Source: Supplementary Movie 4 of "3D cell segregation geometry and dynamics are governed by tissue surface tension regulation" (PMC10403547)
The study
The authors mix two vertebrate cell types in 3D culture, film how the cells arrange themselves over hours, and test how adhesion and actomyosin contractility affect this.

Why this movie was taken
It is one of the basic, unperturbed recordings of a model cell pair, with no inhibitor or genetic change. A431 human epithelial carcinoma cells (red, CellTracker Red CMTPX) and HT1080 human fibrosarcoma cells (green, CellTracker Green CMFDA) were mixed in suspension in roughly equal numbers. About 3000 cells sit in a non-adherent agarose microwell (800 µm wide and deep), so cells can attach to each other but not to the well. The dyes mark cell type only. Single panel, widefield epifluorescence with a 10x objective, so out-of-focus light from other depths overlaps. Recorded at 10 min per frame according to the paper; many frames in the file look repeated, so use the printed clock, which runs from 1.5 h to 26.5 h after mixing. Scale bar 100 µm.

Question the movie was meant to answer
How do the positions of the red and green cells, and the shape and size of the whole cell group, change over time, if at all?

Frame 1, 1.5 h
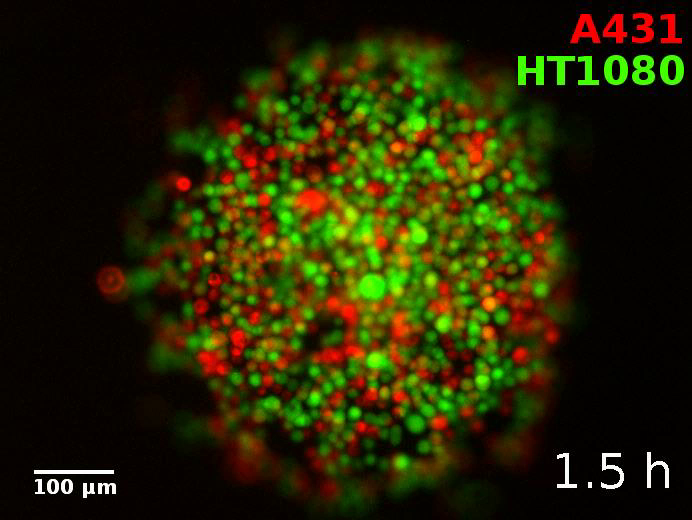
Two tumour cell types with different adhesion systems have been put together as loose single cells and must now build a tissue using only contacts with each other, since the agarose offers no foothold. From other work, A431 cells retain epithelial junctions based largely on E-cadherin, while HT1080 fibrosarcoma cells are mesenchymal, rely more on N-cadherin and matrix-binding integrins, and are highly motile. In such mixtures, cadherin bonds and cortical actomyosin together set the tension at each cell-cell and cell-medium surface. Cells that exchange neighbours can lower the total surface cost, rounding up the group and, if like and unlike contacts differ enough, sorting by type. The movie asks whether this pair does so without any perturbation.

At 1.5 h the population is still close to its seeded state. A431 and HT1080 cells are interspersed from centre to edge, with only small same-type clusters, which could be chance or early adhesion. Most cells remain individually round, so contacts have probably spread little. Dark gaps, a ragged margin and stragglers show a loose collection roughly 550–600 µm across, not yet a compacted aggregate. Cells of mixed signal are most simply explained by overlap between depths, not fusion.

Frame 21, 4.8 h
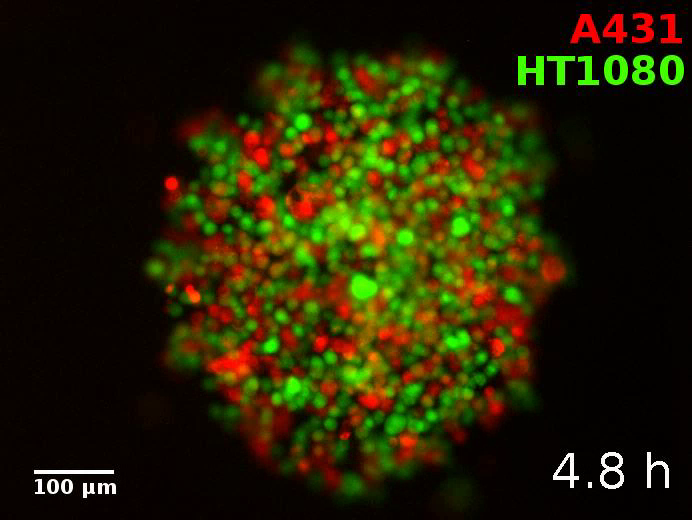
The mixed cells are beginning to hold together as one tissue, with adhesion and local packing running well ahead of any sorting. The void below the centre fills in by about 3 h, the loosely connected fringe is drawn in or lost, and the group narrows by only about 5%. Gap closure this early probably reflects cells pulling on new cadherin contacts and settling into the spaces, though gravity in the well could contribute. The margin now carries lobes and notches, suggesting that local clumps cohere before tension across the whole group is strong enough to round it.

A431 and HT1080 cells still mix from centre to edge. Small same-type patches look somewhat coarser, notably A431 cells near the lower-left margin, but neither type has claimed the core or surface. The large HT1080 cell or clump near the centre repeatedly elongates and rounds while staying near the same place, consistent with active cortical contractility without long-range migration. A solid A431 body about 40 µm wide, up and to the left of it, opens dark cavities from about 3.5 h. It could be a small A431 cluster forming a fluid space, or a large cell becoming vacuolated or damaged.

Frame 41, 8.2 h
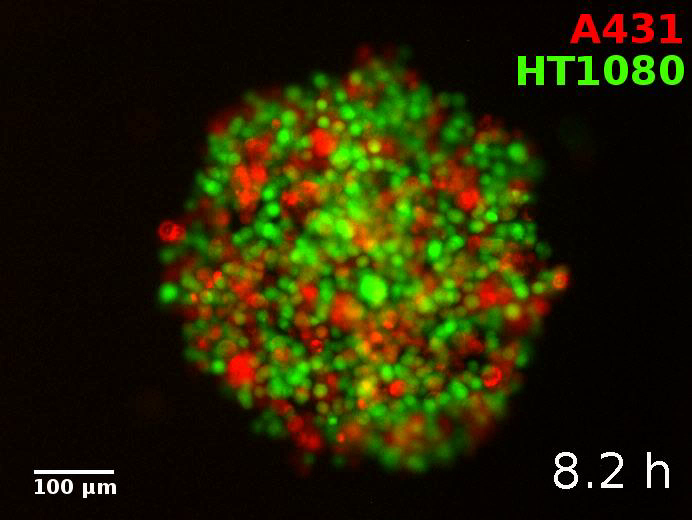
The cells are now pulling together as a cohesive aggregate. Tension across the group is smoothing its outline, while sorting by type remains local. The group shrinks about 5% across, the upper-left notches fill, and the lobed margin becomes rounder, though bumps remain. Growing cadherin contacts and cortical actomyosin probably drive this, since each cell-cell contact removes surface exposed to medium. A loose clump at the lower right joins the margin around 6-6.5 h, first as a protruding flap, and is drawn into a broad lobe by 8.2 h, showing that adhesion and pulling can incorporate stragglers within a couple of hours.

A431 cells form somewhat coarser patches at upper left, upper right and near the centre, and the lower-left A431 cluster becomes more compact. HT1080 cells fill much of the space between. Short-range neighbour exchange with stronger A431-A431 adhesion could explain this, but shifting overlap between depths could exaggerate it. Both types still occupy core and edge, so no inside-outside order has emerged. The cavitated A431 body hollows into a thin-walled ring about 45 by 55 µm at 7.2 h and then crumples by 8.2 h, so its cavity does not last; its collapse may come from pressure of the packing neighbours or from damage.

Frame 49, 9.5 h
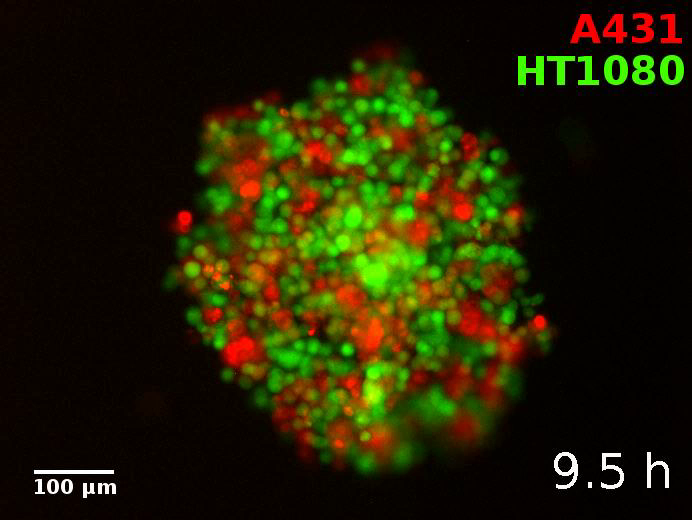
The aggregate is now contracting unevenly: it narrows by roughly 7-10% from side to side while its length barely changes, so it becomes slightly elongated and angular. This qualifies the earlier smoothing: the upper-right notch flattens and the lower-left flank straightens, but a corner persists at the upper left and a lobe at the top. Cell-generated tension probably pulls in the flanks faster than cells can rearrange within the lobes, although tilting or a change in depth could contribute. The out-of-focus lower-right lobe suggests that tissue there lies at another depth.

Sorting remains local. A431 patches at the lower right and below the centre look broader, consistent with like-cell adhesion, but HT1080 cells still separate them and both types reach the margin. The large central HT1080 cell or clump extends a short projection around 8.8–9.0 h, rounds by 9.3 h, then borders a broader HT1080 patch. This could reflect protrusion and retraction, or a neighbour moving past. The crumpled A431 body is no longer recognisable by 9.5 h, having been compressed, dispersed or carried to another depth.

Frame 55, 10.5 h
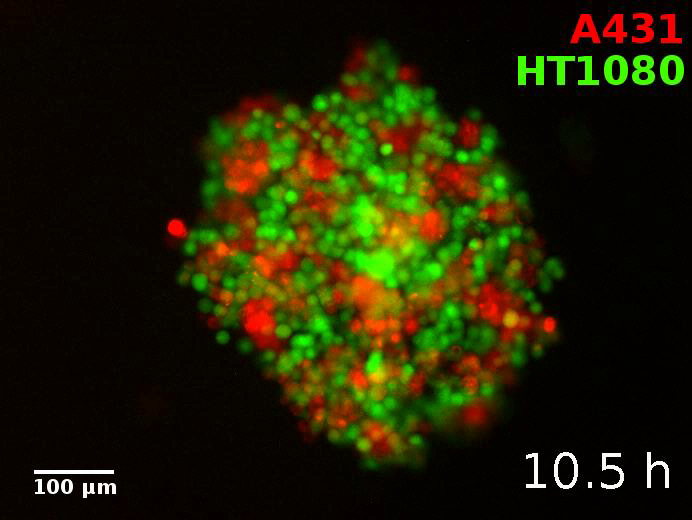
The aggregate is now remodelling its outline more than shrinking: its overall width and length hold roughly steady, so the side-to-side narrowing noted at 9.5 h has paused. Cells along the lower-left flank move inward, carrying the bright A431 cluster with them, and the diffuse lower-right lobe is partly drawn in. Meanwhile the top lobe becomes more pointed and its notch with the upper-left lobe deepens. Actomyosin tension is probably pulling within local clumps before the whole group can round up, though tilting could contribute to the changing outline.

Like-cell patches coarsen modestly. Neighbouring A431 cells at the upper left form a compact cluster by 9.8 h, and an A431 patch comes to border the central HT1080 patch from below. The large central HT1080 cell or clump stays in place, but its round outline merges into that patch by 10.5 h, suggesting contact spreading or overlap in depth. Both types still occupy core and margin, and a few edge cells remain barely attached.

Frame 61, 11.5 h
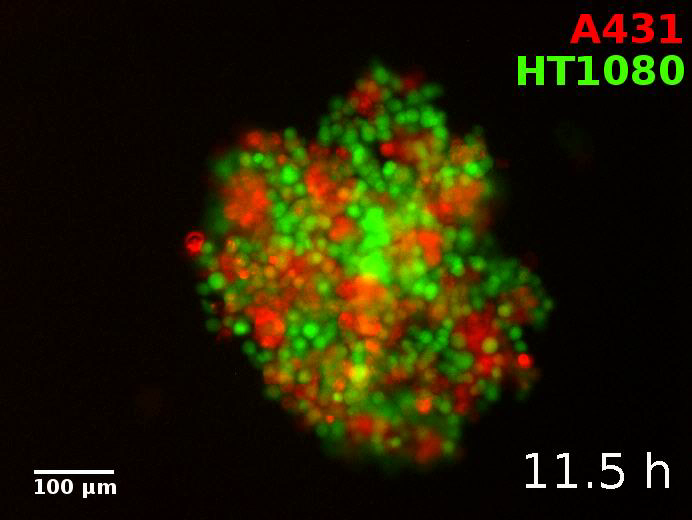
The aggregate resumes contracting, but as several separately cohering clumps. It shrinks roughly 5% in both length and width, while the previously smooth upper-right flank buckles inward from about 11.2 h and becomes a deep notch by 11.5 h. The notches beside the top lobe also deepen. Actomyosin tension probably pulls cells toward local centres faster than weak contacts between clumps can hold or rearrange, although the flank also blurs, so some tissue may be folding out of focus. In contrast, the lower-right lobe is absorbed into a rounder lower margin, so local fusion and indentation proceed together.

Sorting remains short-range. Two central HT1080 patches join into a continuous column by about 11.2 h, and A431 cells at the upper right form a broader patch, consistent with like-cell adhesion but perhaps exaggerated by compaction bringing depths into overlap. Both types still occupy core and margin. The A431 cell at the left edge turns ring-like yet stays attached; defocus or cell damage could explain this.

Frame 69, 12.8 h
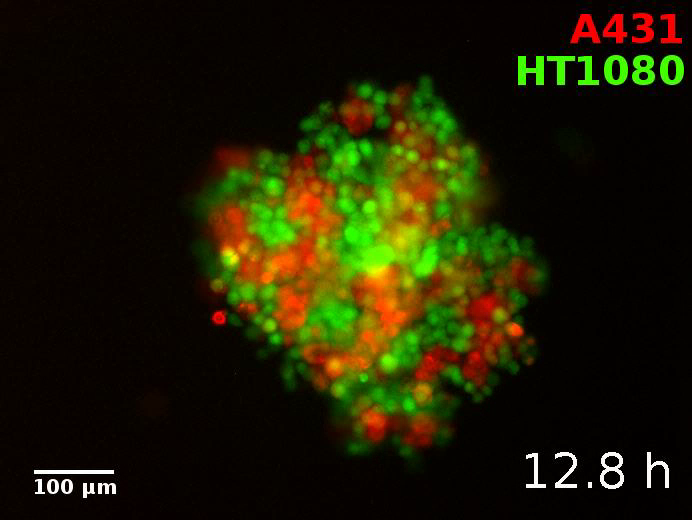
The aggregate keeps contracting, losing roughly 5% in both length and width and about 10% of its projected area, while its lobes deform and partly fuse rather than rounding up together. The upper-right lobe joins the top lobe as the notch between them fills, and the pointed top flattens. In contrast, the deep right-hand notch persists, and the lower margin now pinches into a distinct lobe. Actomyosin tension is probably fusing adjacent clumps where contacts can zip up, while poorly connected clumps pull apart. Cells on the left shift down and those on the right shift up, a turn of about 6° for the group as a whole, so rotation accounts for some cell displacement.

Like-cell patches coarsen locally: A431 patches left of centre form a broader band, while HT1080 cells gather into compact patches beside it. The central HT1080 column does not last, however; by 12.2 h it gives way to a short cluster and a neighbouring patch, so its earlier joining may have been transient contact or overlap in depth. Both types still occupy core and margin. The ring-like A431 cell, if it is the same one, travels about 100 µm along the left flank, suggesting weak attachment.

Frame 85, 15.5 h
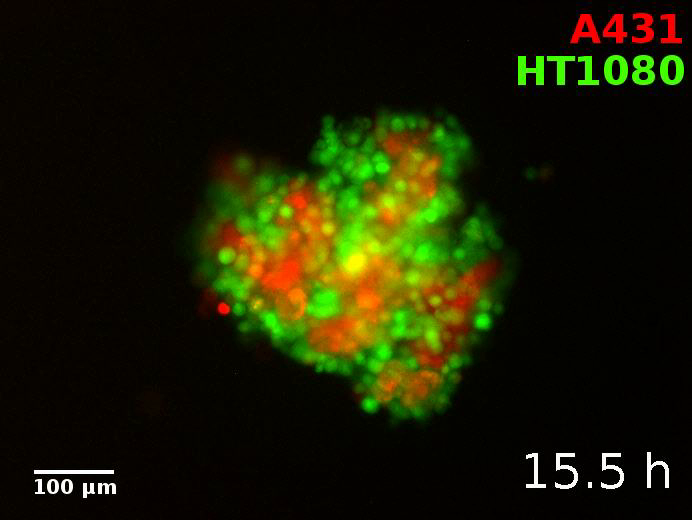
The aggregate is tightening markedly, and the first hint of inside-outside order appears within its lobes. It shortens by about 10% by 13.8 h, spreads again slightly around 14.2 h as the upper-left lobe extends, then contracts in both directions, ending roughly 12% narrower and nearly 20% shorter. Actomyosin tension is probably overcoming resistance at weak contacts between clumps. Some of the late change may be folding, because the upper-left lobe goes out of focus between 14.2 and 14.8 h. The lower lobe, still pinched at 14.2 h, is drawn inward, and the right-hand lobe moves in, while the notch between the upper-left and top lobes persists.

HT1080 cells form a more continuous rim along the lower-left flank from about 14.2 h, and by 15.5 h they also border A431 patches in the top and lower lobes. The A431 share of the dye signal in the outer zone falls from about one half to one third, but stays near one half in the middle. Stronger A431-A431 cohesion could be drawing A431 cells inward and leaving HT1080 cells outside. The order is incomplete: A431 cells still reach the right and upper-left margins, and HT1080 cells remain inside.

The peripheral A431 cell alternates between ring and compact spot, favouring defocus over the damage suggested earlier.

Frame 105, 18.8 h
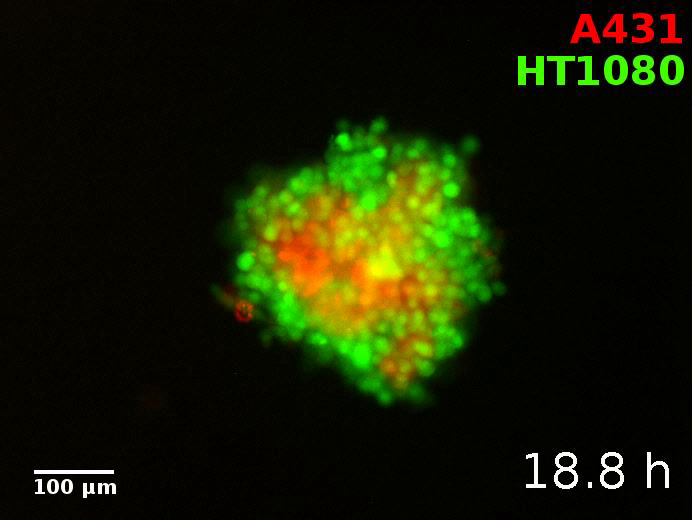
The lobes now merge into one compact aggregate, and the inside-outside order first hinted at 15.5 h spreads to most of the tissue. The notches beside the top lobe and on the right flank largely fill between 16.0 and 17.5 h, while the group tightens gradually, ending roughly 7–8% narrower and shorter, with about 17% less projected area. Actomyosin tension is probably zipping up contacts between clumps, with cells rearranging across the former boundaries.

A431 patches left of and below the centre join into a broad inner domain as the HT1080 patch between them fades by about 17.2 h, either displaced or hidden by overlap. HT1080 cells border most of the margin by 18.3–18.8 h, including the right flank, where A431 cells had reached the edge, and the A431 share of signal in the outer zone drops to about one fifth. Stronger A431 cohesion with HT1080 cells spreading around it could explain this; the group also turns by about 8°, too little to produce a rim on all sides. Small HT1080-marked cells seen against diffuse A431 signal suggest coverage above or below too. A431 cells still approach the lower margin, so sorting is incomplete.

The peripheral A431 cell's signal breaks into puncta by 18.8 h, reviving the possibility of damage that I discounted at 15.5 h.

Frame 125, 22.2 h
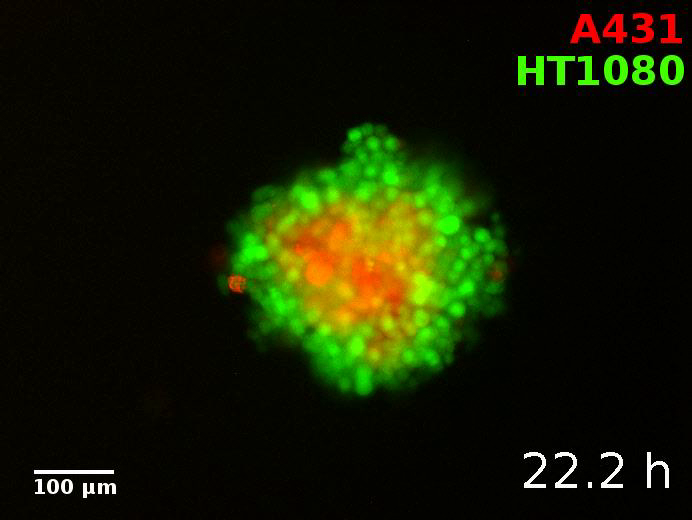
The aggregate has nearly stopped contracting, while its cells continue to sort: A431 cells consolidate as an inner domain and HT1080 cells become a thicker, more continuous shell. Overall size holds at about 350 µm, so this order is unlikely to be just a by-product of compaction. The A431-rich patch that approached the lower margin at 18.8 h is bordered by HT1080 cells by 22.2 h, and the upper-right A431 region also lies farther inside. Stronger A431 cohesion probably draws these cells together, leaving HT1080 cells at the surface, though rotation, about 8° here, could move some patches inward in projection.

The left and central A431 patches draw into a nearly continuous band. The bright mixed-signal patch beside it can be followed through a fainter spell around 20–21 h, moving about 45 µm toward the right flank between 19.5 and 22.2 h, while its overlapping A431 signal falls. The group as a whole shifts by less than 10 µm, so this probably is an HT1080 cluster being displaced outward rather than drift. The lower corner rounds off, but HT1080 cells at the top narrow into a knob, and many rim cells stay individually round, consistent with weaker HT1080 cohesion. Other HT1080 cells remain superimposed on the core.

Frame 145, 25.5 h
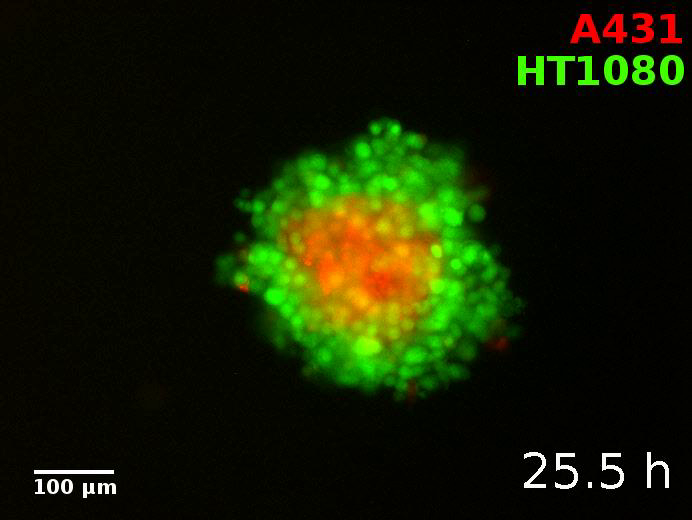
The mixture is now close to a core-shell arrangement: A431 cells draw into one compact core while HT1080 cells form a deeper shell. The aggregate no longer shrinks and even widens by roughly 5–8% as loose rim cells spread outward, so continued sorting is separate from overall compaction. A431 cells withdraw from the lower and upper-left regions, and by about 24–25 h their right-hand border with HT1080 cells is much sharper. Strong A431 cohesion and cortical tension probably minimise this interface, although rotation could contribute.

The bright HT1080 cluster noted at 22.2 h reaches that border by 23.8–24.3 h and loses most overlapping A431 signal, supporting outward displacement; by 25 h it is no longer distinct, having dispersed or changed depth. HT1080 cells fill in beside the top knob, yet many rim cells stay round and loosely packed, consistent with weaker cohesion. A few A431-marked cells or fragments remain outside the shell, and some HT1080 cells still overlie the core.

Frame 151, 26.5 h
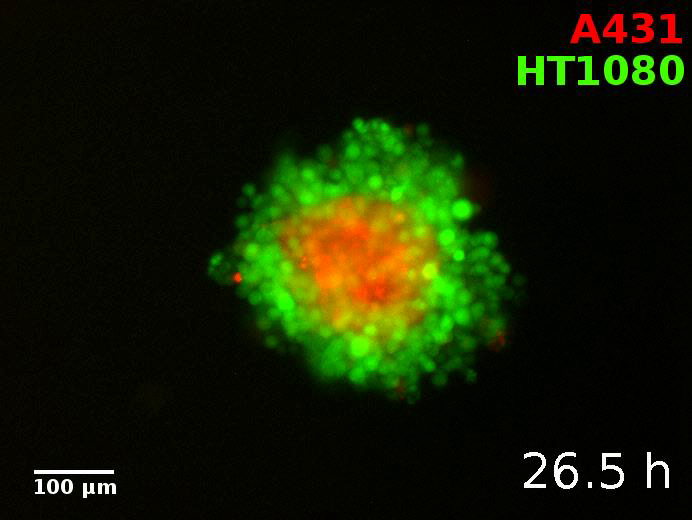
The aggregate has reached a near-steady core-shell state in which the A431 core holds together while HT1080 cells keep shifting around it. Over this last hour the A431 core stays about 190 µm across, and the whole group stays roughly 350 by 390 µm, so neither contraction nor sorting advances much. The core looks more uniform by 26.5 h, with fewer distinct HT1080 cells over its upper part. They may have moved off into the shell, though a change in focus could also hide them.

HT1080 cells at the top gather beside the narrow knob and broaden it from about 26.2 h, while a notch opens on the upper-right flank. Their round shapes and ragged outer edge, against the smoother core border, suggest weak HT1080-HT1080 adhesion, with strong A431 cohesion probably holding the core. This unperturbed recording cannot separate cadherin adhesion from actomyosin tension as the cause. A431-marked spots still lie at the periphery, so sorting ends nearly, not fully, complete.

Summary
A431 and HT1080 cells, able to grip only one another, turn a loose mixture into a compact, sorted aggregate. At 1.5 h mostly round cells of both types are interspersed across about 550–600 µm. By 9.5 h the gaps have closed and small like-cell patches have formed, but both types still reach centre and margin. Contraction is uneven and fastest between 10.5 and 15 h, when clumps pull into lobes separated by notches and the projected area falls by more than a third. From about 15 to 18.8 h shrinkage slows, the lobes merge into a group about 350 µm across, and A431 patches join inside while HT1080 cells border most of the margin. Shrinkage then stops but sorting continues, leaving by 25.5–26.5 h one A431 core, about 190 µm across, within an HT1080 shell.

Stronger A431-A431 cohesion, from E-cadherin contacts and cortical actomyosin, probably gathers the core while less cohesive HT1080 cells remain outside. This movie does not test either mechanism. In the paper's companion 3D recording, the untreated group's outline shrinks by nearly half, but with the ROCK inhibitor Y27632 it shrinks by less than 10% and stays poorly sorted at 26.7 h, which supports a need for contractility.

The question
Cell positions change from intermixed to A431 inside and HT1080 outside, while the group contracts from a ragged disc through a lobed shape to a compact, bumpy aggregate of roughly 350 by 390 µm. Compare 1.5 h (mixed), 12.8 h (patchy and lobed), 18.8 h (compact, mostly HT1080-bordered) and 26.5 h (core and shell). The movie answers the question clearly for position, size and outline in projection. It answers only partly in three dimensions: widefield overlap cannot show whether the shell is complete above and below, and tilting could affect the apparent shape. Some A431-marked spots stay outside, so sorting is incomplete. It is a single aggregate, and the cause remains untested here.

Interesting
1. Compaction leads and sorting outlasts it. About three quarters of the loss in projected area is over by 13.5 h, while the A431 share of signal at the rim is still near one half. That share then falls to about one fifth by 18.8 h and one seventh by 25.5 h, although size has stopped falling. Different processes may limit each. I am fairly confident of the timing, less of the cause. Test: confocal or light-sheet tracking, with timed myosin inhibition or E-cadherin blockade.

2. HT1080 shell cells stay round and loosely packed at 26.5 h beside a smoother A431 core. The shell may be weakly cohesive, which could favour detachment of cells. I am confident of the appearance, moderately of weak cohesion. Test: measure surface tension in single-type aggregates, and alter N-cadherin levels in HT1080 cells.

3. A few A431 cells or fragments never join the core; one at the left flank looks ring-like, then punctate by 18.8 h. They may be dying, or stranded by the HT1080 shell. Separately, an A431 body inside the group hollows from about 3.5 h into a ring about 50 µm wide and is lost by 9.5 h, perhaps a short-lived lumen or a damaged cell. I am unsure, since defocus alters their look and the identity of the peripheral cell is not continuous. Test: viability and caspase dyes, membrane and nuclear labels, plus adding fresh A431 cells to sorted aggregates.

